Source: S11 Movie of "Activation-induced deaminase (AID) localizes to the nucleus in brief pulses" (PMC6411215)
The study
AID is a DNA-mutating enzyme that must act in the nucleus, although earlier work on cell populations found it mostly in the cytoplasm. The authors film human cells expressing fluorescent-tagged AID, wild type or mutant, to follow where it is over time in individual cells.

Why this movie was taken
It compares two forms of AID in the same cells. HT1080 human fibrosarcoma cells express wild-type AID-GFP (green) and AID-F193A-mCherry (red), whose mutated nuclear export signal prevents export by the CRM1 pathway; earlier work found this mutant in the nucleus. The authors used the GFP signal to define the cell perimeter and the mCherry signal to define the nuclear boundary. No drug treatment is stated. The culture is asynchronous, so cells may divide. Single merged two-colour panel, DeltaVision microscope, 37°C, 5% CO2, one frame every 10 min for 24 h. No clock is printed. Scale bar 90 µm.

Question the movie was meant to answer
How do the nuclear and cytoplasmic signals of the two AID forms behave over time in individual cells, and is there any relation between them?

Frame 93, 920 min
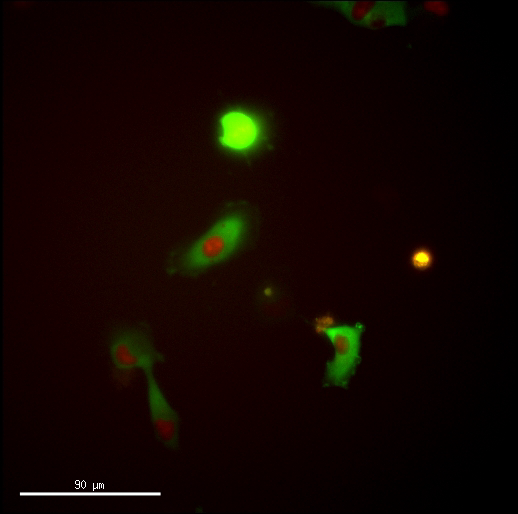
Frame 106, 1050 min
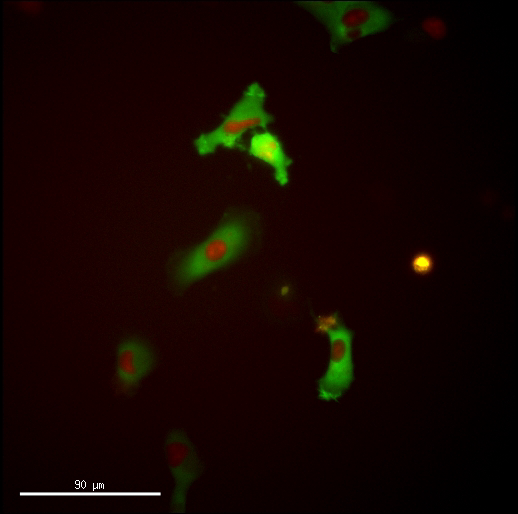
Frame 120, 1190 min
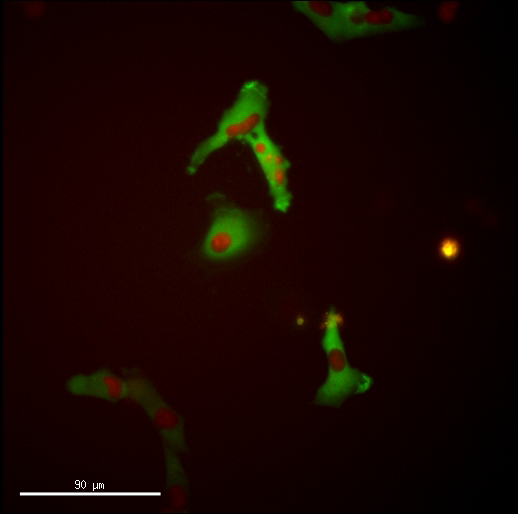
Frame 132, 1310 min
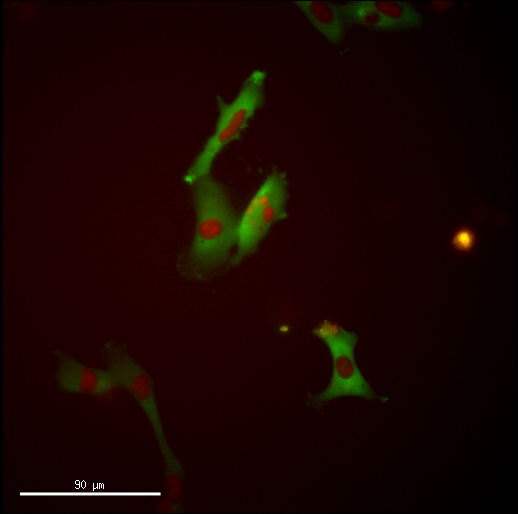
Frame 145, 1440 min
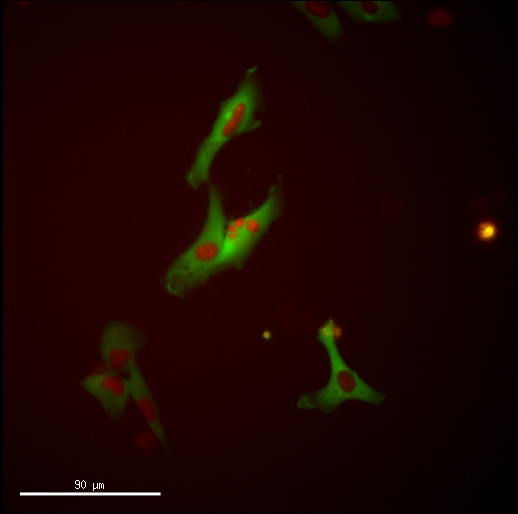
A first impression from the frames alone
Wild-type AID enters and F193A leaves the same interphase nucleus together, twice, five hours apart. Seen: at 1060 min AID-GFP over the nucleus goes from about 0.6 to 1.3 times the nearby cytoplasm and nuclear F193A drops by about a quarter, with F193A appearing in the cytoplasm. It recovers by 1080. The exchange recurs at 1370 min (about 0.5 to 1.25) and recovers by 1400, while neighbours stay sorted and the cell stays spread. Inference: a change in wild-type import or export alone would not release a mutant already unable to use CRM1, so a transient loss of the nuclear barrier that reseals is the simplest cause. This offers a different reading of brief nuclear AID pulses: leaks in the envelope rather than regulated transport. A brief change in transport or retention affecting both forms is not excluded, and this is one nucleus.

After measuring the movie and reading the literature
Some AID nuclear pulses look like leaks
In one cell nucleus filmed twice, the DNA-mutating enzyme AID flooded in as its export-dead version leaked out, and because pieces of a sister cell's broken-up nucleus failed separately and p53 often dropped as AID entered in companion movies, a brief leak in the nuclear barrier is the best explanation for these events, though no marker of the nuclear wall was filmed.

What is missing comes first. No envelope marker or inert nuclear reporter was filmed, so a hole is inferred. A scan of the sister movie S10 found loss of nuclear F193A in only 3 of 29 automatic AID-entry calls; many calls are false, but some visible entries show little red loss.

The two exchanges themselves are real, 2 of 2 in one nucleus. AID-GFP goes from 0.50 to 1.32 of the adjacent cytoplasm at 1060 min and from 0.37 to 1.15 at 1370 min, while export-dead F193A falls 24% and 27%; sorting returns in 20-30 min. The neighbour does not change. F193A lost by the nucleus appears largely in the cytoplasm, with totals conserved to about 10%.

The paper already shows this. Fig 5 pictures this nucleus and plots both events; S7 Fig plots the cytoplasmic rise. The authors mention passive diffusion as one possible exit, leave the mechanism open and place AID among proteins with regulated pulses. I found no discussion of envelope rupture.

Two further tests favour a leak. In the sister cell, one nuclear fragment stays sorted from frame 111 to 129 while another in the same cytoplasm fails, re-sorts and fails again. A cell-wide transport switch does not predict that, though this is one cell and its first failure showed little early F193A loss. In S13, P53-GFP falls 9%, 19% and 16% in 3 of 3 published pulses measured by hand, in the frame in which AID enters. Automatically, 10 of 18 entries show a P53 fall beyond the null in the peak or next frame, 9 of 18 in the peak frame alone, and none a rise; 8 of 18 show no fall. The paper reports P53 accumulating with pulses; on the time scale of one frame I see loss or no change.

HT1080 nuclei are known to rupture in interphase, scored by the same abrupt drop and recovery of a nuclear reporter; fast recoveries near 13 min are reported in lamin A/C-null cells. Transient barrier loss is the best explanation of these two events (about 80%). Local failure of pores or of the Ran gradient cannot be separated from a tear. F193A never fully equalises, the cell came from a long mitosis, and I claim nothing for most pulses or for B cells. An inert NLS reporter with BAF at 30-60 s would decide.

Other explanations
1. Regulated cell-wide change in import, export or retention: about 9%. For: brief, reversible, affects both AID forms; would fit S10 entries without red loss. Against: fragments in one cytoplasm behave separately (1 cell); P53 falls in 10 of 18 calls.
2. Local loss of pore selectivity or of the Ran gradient without a membrane hole: about 9%. For: fragment-specific; AID fusions could diffuse slowly. Against: needs abrupt spontaneous failure and repair. Not separable from rupture here.
3. Proteolysis of F193A with GFP import: about 1%. Against: cytoplasmic red rises by 4-6k as the nucleus loses 7.6k and nuclear signal partly returns in 10-20 min; total conserved only to about 10%.
4. Focus, frame or encoding artefact: about 1%. Against: neighbour flat, channels move oppositely, no duplicates.
Modifier: this daughter came from an unusually long rounding (about 740-960 min) and has a fragmented sister, so its envelope may be abnormal. Round S13 nuclei give some P53 falls too.

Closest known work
Nearest opened: PMC6411215 (source): same nucleus, both exchanges plotted, mechanism left open. PMC8657813 (opened in passages): HT1080 interphase ruptures scored as abrupt mCherry-NLS drops with recovery; same line and signature, no AID. PMC4962089 (opened in passages): repeated spontaneous ruptures in lamin A/C-null mouse cells, >20% NLS drop criterion, fast recovery half-time 13 +/- 6 min; similar size and timing, different cells.
Not opened: PMC3342953 (Vargas 2012, transient interphase rupture in human cancer cells; unavailable); PMC8080619 (abstract: micronucleus rupture frequent and irreversible, whereas the fragment here re-sorted); PMC4565580 (abstract: AID cell-cycle stability).
Left as new: reading these AID pulses as barrier loss, with the fragment-by-fragment behaviour (1 cell) and the P53 fall (10 of 18 calls). Searches 18-20, 26-28, 39 found no paper making this link; open collection, titles and abstracts only.

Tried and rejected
Frame, duplicate and neighbour checks did not explain the events. Proteolysis alone is disfavoured. Automatic S10 scan: 3 of 29 with red loss; calls include overlapping blebbing cells and implausible baselines (N/C 3.0, 4.6), so no rate is claimed. S13 calls not hand-curated: the -43% next-frame value at frame 134 may be a tracking error; the null was computed for the peak frame, so the 10 of 18 (peak or next) is looser than 9 of 18. AID cytoplasm is saturated in the frame-109 S13 pulse. A GFP-bright nuclear tip at frames 137 and 142-144 was seen but not measured. One script failed on a missing file. S8 not analysed.

